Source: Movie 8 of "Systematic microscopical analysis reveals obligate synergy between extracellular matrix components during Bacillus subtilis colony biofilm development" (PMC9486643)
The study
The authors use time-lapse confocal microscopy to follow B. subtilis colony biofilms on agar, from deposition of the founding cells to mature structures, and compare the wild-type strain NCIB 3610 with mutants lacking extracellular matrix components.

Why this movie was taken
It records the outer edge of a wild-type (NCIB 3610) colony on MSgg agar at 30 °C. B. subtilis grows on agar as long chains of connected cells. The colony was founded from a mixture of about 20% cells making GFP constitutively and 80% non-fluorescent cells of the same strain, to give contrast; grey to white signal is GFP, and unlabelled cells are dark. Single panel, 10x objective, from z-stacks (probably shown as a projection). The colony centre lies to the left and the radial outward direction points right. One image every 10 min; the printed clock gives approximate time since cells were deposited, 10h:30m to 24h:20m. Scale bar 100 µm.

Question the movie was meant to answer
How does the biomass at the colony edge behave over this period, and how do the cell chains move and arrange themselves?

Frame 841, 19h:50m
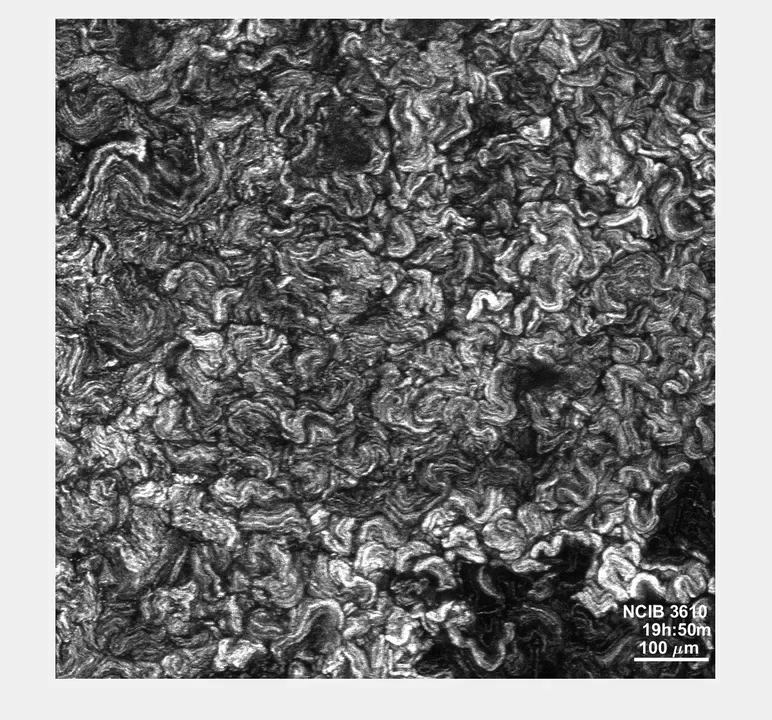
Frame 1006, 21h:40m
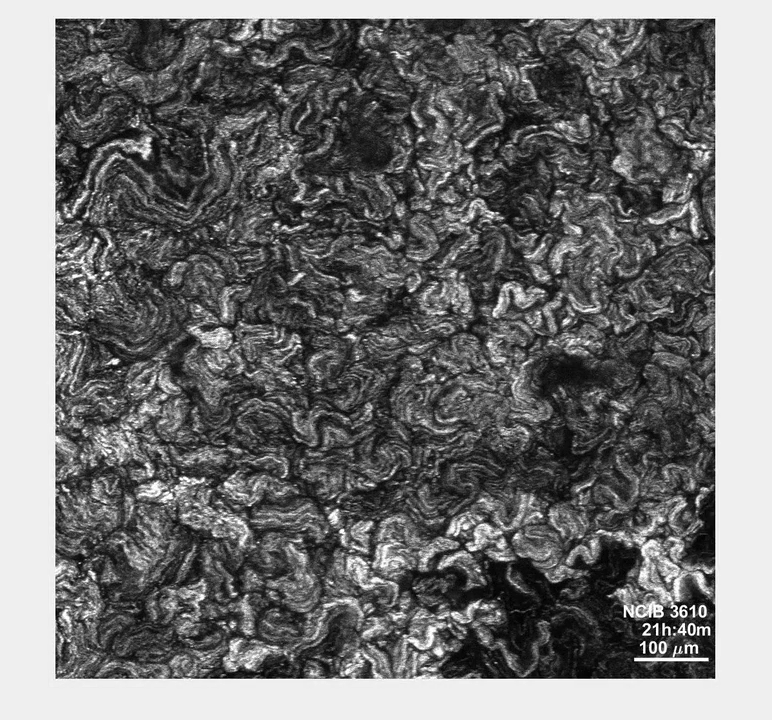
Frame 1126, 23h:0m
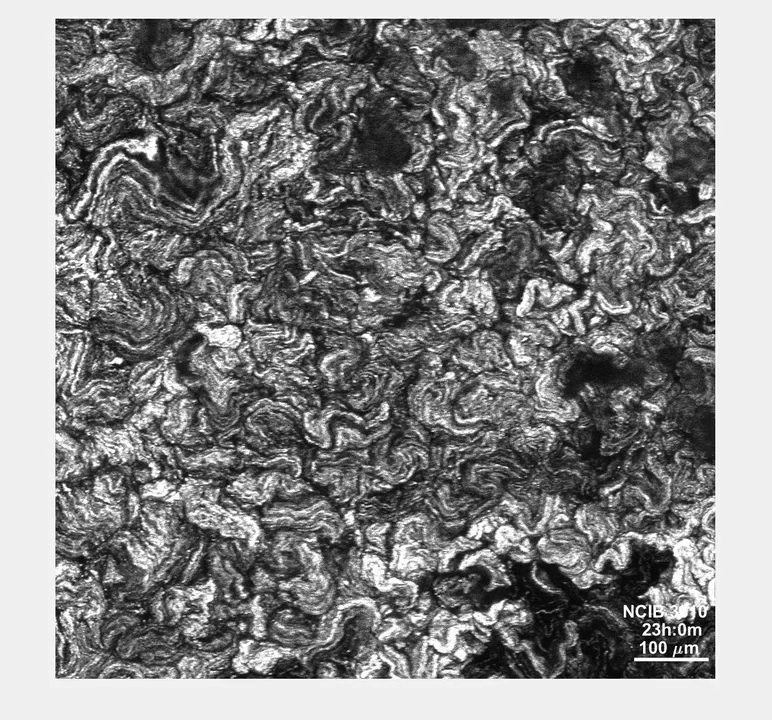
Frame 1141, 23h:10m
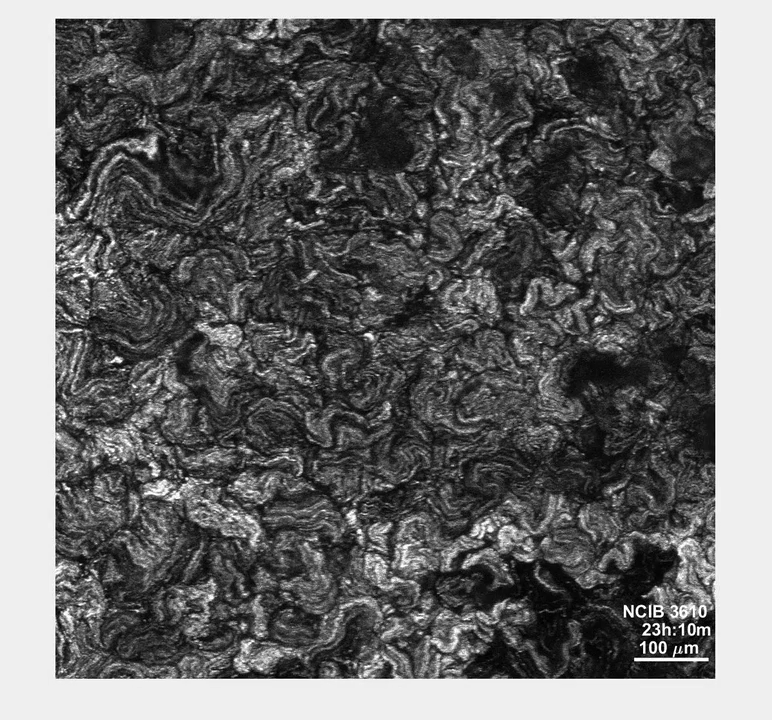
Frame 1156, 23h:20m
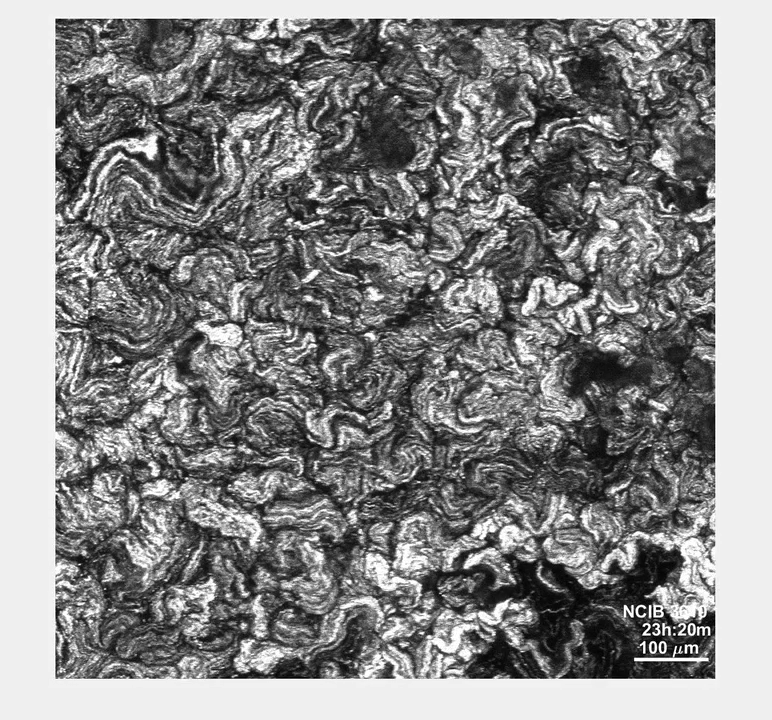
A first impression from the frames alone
The sheet keeps stretching radially for hours after the front has passed, with little refolding. Seen: from 19h50m to 24h20m outer bundles creep outward at 0.4–0.5 µm/min, while the innermost move at less than 0.1 µm/min. By the earlier measurement this is about 20% radial lengthening, and neighbours and most folds are kept. Inference: the new length appears in the spacing of folds more than as new folds, as swelling of a shared matrix would give; distributed chain growth that pulls folds open is the rival. The summary noted that an epsH mutant hardly moves and a tapA mutant does not stretch over these hours in related movies, though those fields may lie elsewhere in the colony.

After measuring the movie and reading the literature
Biofilm keeps stretching long after its edge passes
In the one wild-type colony field measured, the bacterial sheet behind the growing edge was still lengthening outward by about 4% an hour some ten hours after the edge had passed, while three fields from three matrix mutants stood still.

First, the limits. The cause is untested, since inhibitor, osmotic and height measurements cannot be made on this file, and the effect rests on 1 wild-type field, with no second one opened.

A Bacillus subtilis colony spreads as a sheet of long cell chains. Its front leaves this field by about 14 h, and the paper attributes expansion mainly to that front. The finding is that the sheet left behind goes on stretching.

In this field it does. Between 19h50 and 24h20, outward speed rises from 0.03 µm/min near the inner border to 0.54 µm/min at 800 µm: a steady radial strain of 4.1% per hour against 0.4% tangentially. Followed points give 20% in total, and stretching the early image by 1.2 resembles the late one. Synthetic stretches are recovered correctly. Drift cannot create a gradient, and zoom would stretch both axes.

In 3 of 3 mutant fields, tapA, tapA tasA and sipW, the sheet is almost motionless at the same hours. The sipW front had nearly filled its field by 13h50, so a slower front does not explain that mutant. The other mutants were not tested.

The interpretation is only partly supported. Radially running strands lengthen about 21%, as much as landmarks separate, so the stretch is not mainly unfolding; by the first reader's own criterion this favours chain growth. But tangential strands also move 19% apart, which elongation along chains does not give. Template matching finds nearly the same stretch for every strand direction; the tracked strain, in contrast, shows less tangential widening where strands run radially. The methods disagree, and I leave that open.

Local tissue widens about 10% tangentially while the field widens only 2–3%. A known warp and the mutants show that matching does not invent this. So there is hidden compression, which qualifies 'little refolding' and argues against purely passive pulling. Strain is somewhat higher outward, which a pull would also give.

My best reading, an inference, is distributed area gain in a cohesive sheet confined around the circumference. The rate corresponds to a doubling time near 15 h, so growth, matrix and water uptake all remain possible. Against it, tangential strain is lower than simple ring geometry suggests.

The paper reports wild-type interior creep at 0.87 µm/min and none in mutants, argues against swelling and plots no strain. Matrix-driven swelling of colonies is known. This is a new case of a known kind.

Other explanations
1. Chain growth alone, pulling folds open (0.18 as the whole story). For: strand length rises as much as landmark spacing, which meets the first reader's own refuting condition for radial strands; tracked y strain is higher where strands run tangentially. Against: tangential strands also spread about 19% apart, and template stretch barely depends on direction. That condition was not clean, since uniform swelling lengthens strands too.

2. Passive pull by the outer zone (0.13). For: strain is somewhat higher outward. Against: no decay over 4.5 h while the front should be moving away (inferred, as it is out of view), and local tissue also widens about 10% tangentially.

3. Vertical flattening or creep (0.06). For: invisible in a projection, so not excluded. Against: strain is smooth across the field. The wild type is reported to gain volume at 48–72 h (Fig. 7), but that is later.

4. Drift, zoom, scanner or agar deformation (0.03). For: zero motion lies near the left border, and one-axis strain could come from a scan axis. Against: uniform drift makes no gradient, zoom would stretch both axes, 3 of 3 mutant fields show none, and the strain varies across the field. Offsets of about 1 µm between steps occur, so the exact zero point is uncertain.

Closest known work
Nearest: PMC9486643 (source, opened). Same: slow outward creep of interior wild-type biomass, none in mutants. Differs: one mean speed, no strain field, and an argument against swelling.

What is left as new: the spatially distributed, steady radial strain of about 4 %/h in this field, its near-independence of strand direction by one of two methods, and local tangential widening that the field as a whole does not show.

- PMC6491038 (opened, eLife 2019): theory and data for B. subtilis spreading by matrix production and swelling, citing Seminara 2012. Activity mainly peripheral, interiors nutrient-arrested; no tracked interior strain in the passages read.
- PMC5569112 (opened, Nat Commun 2017): V. cholerae colonies swell 16% in diameter at 4 °C without growth and 38% with growth, only with EPS. Same idea and similar size; different species, imposed osmotic change.
- PMC12934947 (opened, preprint 2026): γ-PGA swelling and EPS gelation; notes no effect of PGA on 3610 morphology, which weakens PGA swelling here.
- PMC12919038 (opened, preprint 2026): expansion led by a narrowing vegetative front; no tracked interior strain in the passages read.
- Seminara 2012: not found in the search, not opened.

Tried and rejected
- Drift, magnification and scanner artefact: tested with a two-axis affine fit, synthetic stretches and 3 mutant fields; disfavoured.
- Bias of template matching towards wider stretch: tested with a known warp, with and without blur, and with 3 mutant fields; not found.
- Growth along chains only: tested two ways. The tracked strain depends on strand direction, the template method hardly does; not settled.
- Tangential strain from ring geometry: the measured value is lower than expected for a field inside a 3.9 mm colony, so I no longer use it as support.
- A joint template grid search returned nothing and was rerun smaller.
- mmc10 (early tasA) and mmc26 (bslA from below) were opened but did not fit.

